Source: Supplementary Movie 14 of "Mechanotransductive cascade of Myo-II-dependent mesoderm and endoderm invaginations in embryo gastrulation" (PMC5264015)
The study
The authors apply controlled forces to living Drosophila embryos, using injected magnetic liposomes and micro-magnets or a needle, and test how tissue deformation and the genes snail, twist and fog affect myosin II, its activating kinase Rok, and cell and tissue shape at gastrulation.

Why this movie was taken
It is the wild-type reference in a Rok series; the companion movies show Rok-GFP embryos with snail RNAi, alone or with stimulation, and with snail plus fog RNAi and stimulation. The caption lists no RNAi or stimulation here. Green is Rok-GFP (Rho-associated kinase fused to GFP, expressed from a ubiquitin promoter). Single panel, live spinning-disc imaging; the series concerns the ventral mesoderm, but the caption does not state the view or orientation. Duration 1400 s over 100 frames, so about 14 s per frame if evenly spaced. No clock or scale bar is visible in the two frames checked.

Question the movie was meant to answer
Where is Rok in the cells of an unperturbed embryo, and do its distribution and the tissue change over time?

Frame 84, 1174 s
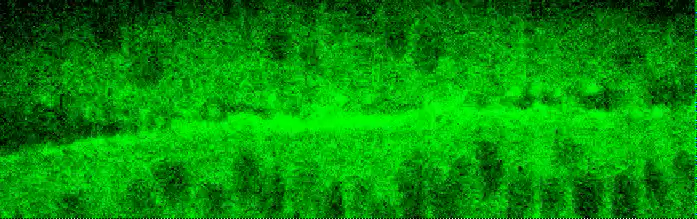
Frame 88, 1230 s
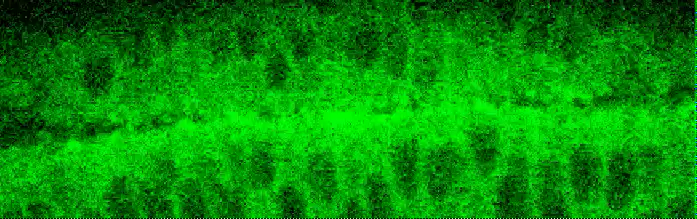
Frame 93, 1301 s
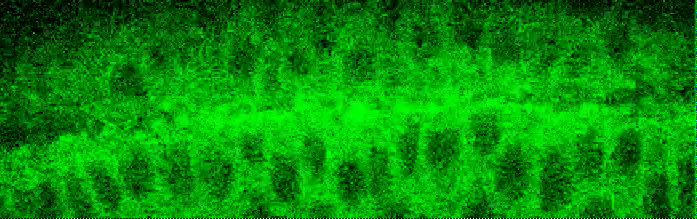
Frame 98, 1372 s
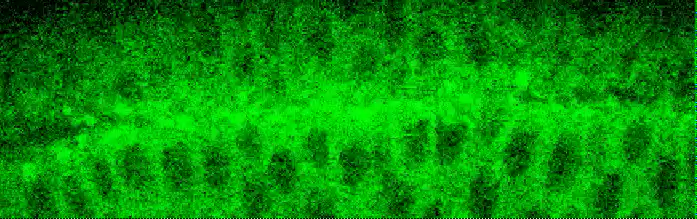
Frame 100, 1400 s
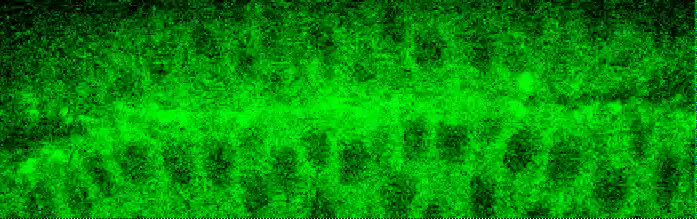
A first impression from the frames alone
Near-side nuclei may spread along the furrow axis as convergence slows. Frames (read by eye from the sheets): from about 1301 to 1400 s, nuclei near the open wedge keep almost the same position along the furrow. Nuclei in the middle shift slightly toward the slit end, and those near the slit shift the same way by up to about a third of a nuclear width. Rigid drift would move all of them equally. A graded shift is what slow stretching along the furrow would give. The notes only follow movement toward the seam. Known: germ-band extension lengthens the trunk along this axis soon after ventral furrow formation. Inference: the tissue may switch from inward flow to axial extension while the lips are still unsealed. The displacement is small, and nuclei tilting on a curved surface could mimic it.

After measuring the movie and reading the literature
Tissue starts lengthening as the furrow seals
As the belly furrow of a fly embryo closes, the nuclei on both of its sides begin to spread apart along the furrow, which fits the start of the well-known lengthening of the body axis.

What could not be tested comes first: no membrane marker, z-stack, orientation or extension-defective embryo is available, so the cause of the movement below is inferred.

The ventral furrow carries mesoderm inward, and the germ band then lengthens the trunk. The reader suspected that nuclei beside the closed furrow spread along it in the last 100 s. They do. Between frames 93 and 100 near-side nuclei move about -2 px near the open wedge, almost nothing in the middle, and +9 px near the slit, roughly 0.3 of a nuclear width. Of pairs more than 60 px apart, 72 of 80 separate; of neighbouring gaps only 8 of 13 widen, so the stretch shows only over several nuclei. Automatic tracks agree on the near side (47 of 51 distant pairs) and for far-side nuclei (84 of 92), but not for nine tracks of texture beside the seam (19 of 33). The correlation method recovers known stretches. Rigid drift cannot produce this.

The timing in the finding is wrong. Strain has no consistent sign at frames 77-83, is positive in all 29 fits from frame 84 on, is highest at 87-91, and has already fallen in the reader's frames. At its highest, the lips still move toward the seam at about 3-6 px per frame. The tissue does not swap inward flow for extension; the two overlap and decline together.

The other wild type reaching closure, s10, reverses in the same way: shortening in 17 of 17 frame pairs at 61-77, lengthening in 8 of 8 at 82-89. A wild type ending with the furrow open, s5, shows none. Stimulated snail RNAi shows a weaker stretch, partly before its furrow closes. Unstimulated snail RNAi shows none, which sits awkwardly with extension unless that embryo is simply younger.

The likeliest cause is the onset of germ-band extension (about 0.7). Published work puts mesoderm sealing within half a minute of that onset in three of three wild types (PMC4636290), and states that invagination and extension overlap (PMC11081494). The source timeline predicts extension here (Fig. 6a), but its Rok figure stops at 660 s.

The main doubt is the section: nuclei enter the plane as strain rises. The later gradient survives controls for nuclear darkness and cross-furrow speed, so it is safer than the peak. Recoil from the earlier shortening could contribute; the pause between them is long here but short in s10.

In short: a correct observation of a known event, with its onset and the proposed switch misjudged.

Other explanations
1. Changing section or tilt on a curved surface, about 0.15. For: nuclei enter the section at frames 84-92 as strain rises; near-left windows move as a block with a step near x=190 at 87-92; s10 correlation drops to 0.59-0.75 at frames 82-87, where cells change depth. Tested: at frames 93-100 the gradient survives adding cross-furrow velocity, darkness trend and y (near 3.9±0.6, far 4.6±0.9), and in the tracks of steadiest darkness (near 3.9±1.2, n=5; far 4.1±0.9, n=7), a check. Darkness is a weak proxy for depth, so the rival is reduced, not excluded, and the peak at 87-91 is less safe than the later stretch.
2. Elastic recoil from the earlier axial shortening, about 0.1 alone. For: same axis, opposite sign; in s10 lengthening follows shortening with only about 5 near-zero frames between. Against: about 28 near-zero frames (57-85) separate them in the main movie. It could add to GBE.
3. Rigid drift or in-plane rotation: excluded as the cause, since neither gives du/dx.
4. Tracking error: unlikely, about 0.05 with anything else.

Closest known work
PMC4636290 (opened by passages), nearest: mesoderm sealing coincides with axis-extension onset within 0.5 min in 3 of 3 WT, with mapped AP cell elongation. Differs: tracked membranes and mutants; here nuclei in a Rok movie. What is left as new: only the re-measurement in this movie.
PMC11081494 (opened by passages): mesoderm invagination overlaps extension in time; AP strain sets time zero. Same overlap, better data.
PMC5843464 (opened by passages): whole-embryo flow goes from furrow phase to GBE phase.
PMC9187723 (opened by passages): AP midline flattening and a method for AP shortening during furrowing; bears on the earlier shortening, but its shortening result was not read.
PMC13060839 (not opened, abstract): two-state model of GBE.

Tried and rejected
Nuclear size as a test of z-motion was too noisy; darkness trend was used instead. One direct match at its search limit was dropped, with its effect stated. s16 as a GBE control: shows the method does not create strain, but its stage is unaligned and it has many near-repeated frames. First s10 fits spanned sinking tissue and were replaced by single-row and two-row fits. My first far-side fit (24 tracks) mixed nuclei with seam texture; now split. Large du/dy values were not interpreted. Anterior or posterior identity of the open end was not assigned.

